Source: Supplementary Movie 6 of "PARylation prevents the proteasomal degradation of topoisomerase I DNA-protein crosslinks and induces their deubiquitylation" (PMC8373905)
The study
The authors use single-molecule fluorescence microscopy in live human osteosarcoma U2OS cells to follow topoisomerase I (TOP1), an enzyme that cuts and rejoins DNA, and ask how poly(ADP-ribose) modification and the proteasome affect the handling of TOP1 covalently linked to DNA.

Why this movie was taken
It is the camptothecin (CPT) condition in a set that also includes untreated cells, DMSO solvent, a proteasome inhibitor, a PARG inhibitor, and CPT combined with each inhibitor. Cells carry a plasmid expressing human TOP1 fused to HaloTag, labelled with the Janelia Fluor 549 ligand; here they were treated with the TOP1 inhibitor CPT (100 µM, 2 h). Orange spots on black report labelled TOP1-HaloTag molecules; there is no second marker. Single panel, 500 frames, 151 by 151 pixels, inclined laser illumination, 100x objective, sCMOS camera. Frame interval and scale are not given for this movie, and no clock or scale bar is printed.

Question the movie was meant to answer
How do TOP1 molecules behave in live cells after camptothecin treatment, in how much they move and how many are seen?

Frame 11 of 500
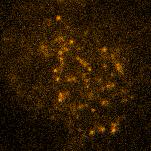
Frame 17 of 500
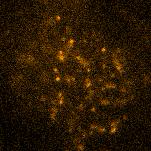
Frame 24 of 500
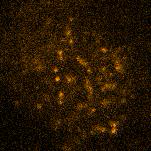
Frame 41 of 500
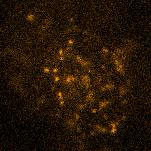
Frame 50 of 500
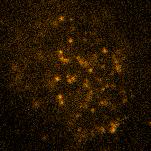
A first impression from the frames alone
One lower-edge location is occupied by TOP1 again and again before a bright, stable stay begins. Seen: TOP1 gives a compact spot here at frame 11 and leaves within a few frames. Weaker signal is back at nearly the same place in sheet frames 243, 286-328, 371 and 400. From about 457 it is steadily occupied, and it is among the brightest compact signals at 494-500. The notes treated the early visit and the late stay as unrelated. Known: TOP1 acts where supercoiling is continually produced, and camptothecin traps it only if it is cutting. Inference: this may be a site with persistent torsional demand, where several TOP1 molecules pass before one is held. Chance overlap, a structure drifting in focus, or one dye cycling through dark states could look similar.

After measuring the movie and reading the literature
A "revisited" TOP1 spot that stayed lit
In one drug-treated cell, a spot that seemed to be visited again and again by the DNA-cutting enzyme TOP1 was in fact dimly lit throughout the middle of the film, with a wandering particle passing over it at the start and extra light added in two steps near the end.

TOP1 cuts DNA where twisting stress builds up, and camptothecin holds it there. The first reader proposed that one place at the lower edge of this nucleus was sampled by TOP1 several times before a molecule was finally held. The decisive controls, fixed-cell dye blinking and a marker of transcription or cleavage, do not exist in this data set, so cause is untested. What can be tested is whether there were separate visits.

For this one site, in one cell, the evidence is against them. Bright signal at frames 3-14 and a late rise in two steps, at 450-452 and 493, are real. Between them the place is not empty: a dim, normally sized spot is above threshold in 394 of 396 frames from 15 to 410. The same measurement finds an emptied neighbouring place above threshold in 0 of 46 frames, and low-signal positions in a median 2.5%. The frames listed as revisits lie at the 21st to 97th percentile of this continuous trace. The spot dims and shifts by about 0.8 px near frame 400 but does not vanish. It is not unusual, since 12 of 47 lit foci stay lit in every ten-frame bin.

The early event is not a stay. That particle wanders over roughly 4 by 8 px, with scatter of 1.6 and 2.4 px against 0.3-0.6 px for held spots. Brief brightenings on top of the dim spot are no commoner than at random nuclear positions in general or at most other lit foci. They are commoner than in the ring just around the site, which speaks for the reader, although a lit spot flickers more than dark surroundings. Short extra passages are therefore not excluded.

The late arrival may be a hand-over. A particle held 12 px away disappears at 440-447, one is fitted approaching in 448-452, and the gain (161) matches the loss (154). But identity is lost in between, and at this event size 8 of 75 losses were followed by a matched arrival, against 5.3 by chance (p=0.08; lower thresholds p=0.002 and 0.026). Unmatched pairs also exceed chance in untreated and solvent cells. I give it about one in three.

Across films, step-ups fall on already lit places more than nearby in three CPT cells and little in two controls. With one cell each and flicker unexcluded, this is a lead only.

The paper shows pooled immobilisation and jump lengths, not site histories. Local re-exploration is known for another nuclear protein. As written, the finding misreads a lasting dim spot as repeated visits.

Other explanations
1. Several TOP1 molecules sampling a site of torsional demand before one is trapped (reader): under 5%. For: early and late signals within a few px; more events than the surrounding ring. Against: no dark intervals between the proposed visits, early particle wanders, count below the mean of other lit foci at 3 of 4 thresholds. Cause untested.
2. One dye cycling through dark states: under 5% for the whole sequence, about 30% for the 493 step. Against: not dark in 394 of 396 frames; the 452 signal arrives from the side. No fixed-cell control exists here.
3. Structure drifting through focus: about 10% for the 452 rise. For: broad increment, unresolved by single-frame widths (1.8 px). Against: no common brightening of neighbours, no drift.
4. Camera fixed pattern as the dim spot: 5-10%. For: similar constant foci elsewhere. Against: several pixels wide, shifts and changes in intensity.
5. Dim spot as held TOP1, several overlapping molecules, free dye or debris: not distinguished.

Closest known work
Nearest opened: PMC8373905, same movie, pooled immobilisation by CPT; differs in having no single-site analysis.
PMC4095940 (opened, passages): P-TEFb explores its surroundings redundantly, so that neighbouring sites share a factor; similar in kind to local release and recapture, but no TOP1 or drug.
PMC8095074 (opened, review passages): live-cell FRAP of TOP1 trapping with CPT; ensemble, no single sites.
PMC11301680 (opened): blinking and non-blinking HaloTag dyes in bacteria; not JF549.
PMC4507003, PMC10575952: abstracts only. PMC5041477: not available.
What would be left as new is only one unproved release-and-recapture event; the claimed repeated visits are not left. My searches found no study of repeated TOP1 visits to one site, which is weak evidence.

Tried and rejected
Low event threshold (665 arrivals) called mostly noise; the first event script returned nothing. Unmatched loss-arrival pairs vs shuffle: CPT 43 vs 33.2 (p=0.07), CPT+PARGi 22 vs 17.4 (p=0.11), CPT+BTZ 62 vs 34.8, before 1780 vs 1440 and DMSO 910 vs 544 (all p below 1/300); the excess occurs without drug, so it is not specific to CPT. Intensity-matched pairs in CPT: p=0.002, 0.026, 0.08 with rising threshold, not tested in controls. Repeated arrivals within 2.5 px in CPT are well above a 6 px jitter null, 59 vs 26%: this goes toward the reader's general idea, but is equally expected from flicker of static spots and does not rescue this site.

